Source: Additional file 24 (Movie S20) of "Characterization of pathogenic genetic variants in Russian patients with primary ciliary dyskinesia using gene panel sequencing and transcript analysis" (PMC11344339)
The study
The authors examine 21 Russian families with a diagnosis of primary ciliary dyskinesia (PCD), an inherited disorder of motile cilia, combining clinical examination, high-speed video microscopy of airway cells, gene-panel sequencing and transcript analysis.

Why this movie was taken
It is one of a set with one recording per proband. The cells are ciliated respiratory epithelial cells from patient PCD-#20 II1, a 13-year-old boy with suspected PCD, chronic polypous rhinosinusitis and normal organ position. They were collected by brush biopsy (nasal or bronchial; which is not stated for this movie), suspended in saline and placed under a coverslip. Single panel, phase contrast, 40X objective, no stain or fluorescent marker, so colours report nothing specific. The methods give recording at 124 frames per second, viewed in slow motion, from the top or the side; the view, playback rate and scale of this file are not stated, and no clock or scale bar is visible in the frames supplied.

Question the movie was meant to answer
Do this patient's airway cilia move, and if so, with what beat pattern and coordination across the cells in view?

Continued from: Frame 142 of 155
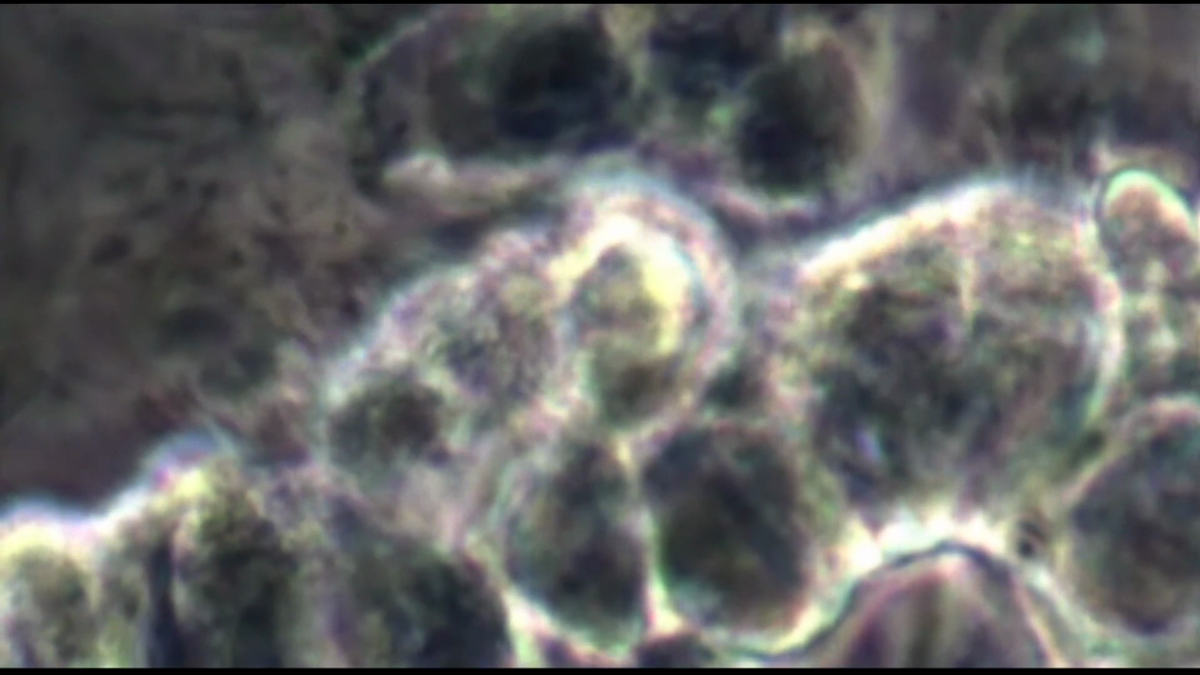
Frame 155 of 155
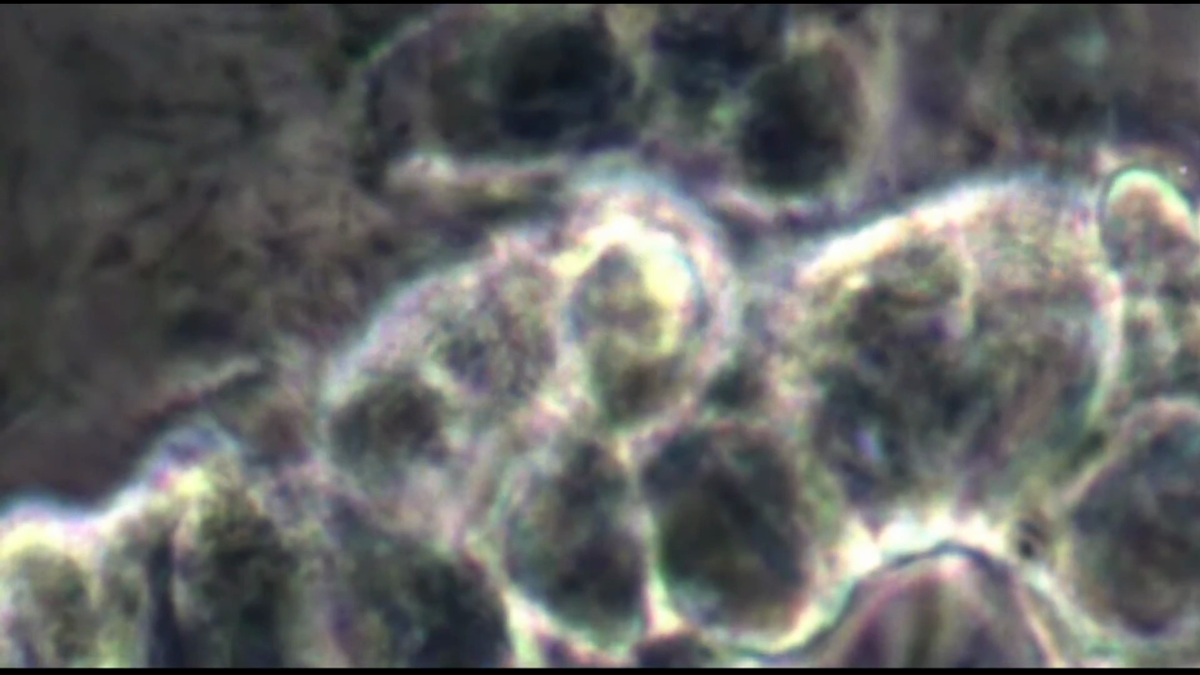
The cilia in the notch finish their second bend, leaning from half-tilted to lie obliquely over the columnar cells, while the cells at their base stay attached. The full lean, begun in the previous interval, takes about 0.15 s, nearly the same as the first, and ends in the posture seen when the movie opened. A brighter bundle beside the neighbouring cell stays upright meanwhile and then fades, so it probably belongs to a separate group of cilia rather than being the shaft that leans. The repetition makes a swept mucus thread unlikely, although some mucus may be carried along. No second recovery from this bend is seen before the movie ends.

Around the bright body, the facing streak fades and returns and the upper dark patch disappears and recovers, again within about one round, so the local rhythm persists. The hair-like shafts over the domed crest still change tilt. Several groups of cilia are therefore motile, some near a normal rate and the notch tuft far below it, with no coordinated wave from cell to cell. This neither establishes nor excludes PCD.

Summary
Several groups of cilia beat on this strip, each at its own rate, presumably using dynein-driven sliding between axonemal doublets. Motion steps double about once every five file frames, so the file probably lacks some recorded frames and spans about 1.5 s rather than 1.25 s at 124 per second. Rates below allow for this; if the frames were consecutive, each would be about a fifth higher.

The clearest cilia are in the notch beside the columnar cells. They lie flat at the start, rise (about frames 9 to 19), stay upright until about frame 58, lean over by 75, rise again by 97, stay upright until about 136 and lie flat again by about 151. Their cycle of about 0.74 s (1.3 to 1.4 Hz) runs twice, and the columnar cells' edge rocks slightly in step. The strand beside the cap of the cell with the bright body cycles at about 9.2 Hz, the streak on the cap's other side and the bright body at about 8.8 Hz. The domed cell's face flickers at about 13 Hz, while hair-like shafts above its crest tilt less regularly at about 5 Hz. No rhythm fades by the end.

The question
The movie answers it in part. Cilia move: the notch shafts can be followed twice between lying and upright. The beat pattern there looks abnormal, with wide bending but a very low rate and a long upright pause. Around the cap the rate is near the usual 10 to 15 Hz at 37 °C, and cooler samples beat more slowly (PMC8471803), but the temperature here is unknown and individual strokes are not resolved. Coordination between cells is poor: patches within the strip differ up to tenfold in rate and no wave is seen crossing between them. Widespread immotility is excluded for the field shown. PCD is not established, because rhinosinusitis can itself lower beat frequency (PMC8471803), and even in healthy children about a fifth of ciliated edges had dyskinetic areas (PMC7545929).

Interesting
1. Neighbouring groups keep separate time. The strand and the streak on either side of one cap slip by about half a cycle during the movie, while the bright body tends to follow the streak. Confidence is high for different rates between distant patches, moderate for the slip. Nasal polyps can keep their beat frequency yet transport mucus slowly (PMC10827508), so lost coordination could matter even where the rate is near normal. Tracking beads in the fluid would test whether these cells still drive flow.

2. The notch tuft pauses as well as moving slowly: it stays upright for about half of each cycle, and each lean or rise takes 0.10 to 0.16 s, about as long as a whole normal beat or longer. Low ATP, injury, mucus load or faulty dynein control could cause this; the movie favours none. Confidence in the slow cycle is high, in its cause low. Rinsing, warming and repeat imaging after air-liquid culture would help separate acquired from inherited causes.

3. The domed cell's face and the shafts over its crest differ in rate, which could mean cilia of overlapping cells at different depths. The face's flicker hints at a short wave within that cell, with low confidence. Focus stacks with acetylated-tubulin staining would show whose cilia they are.

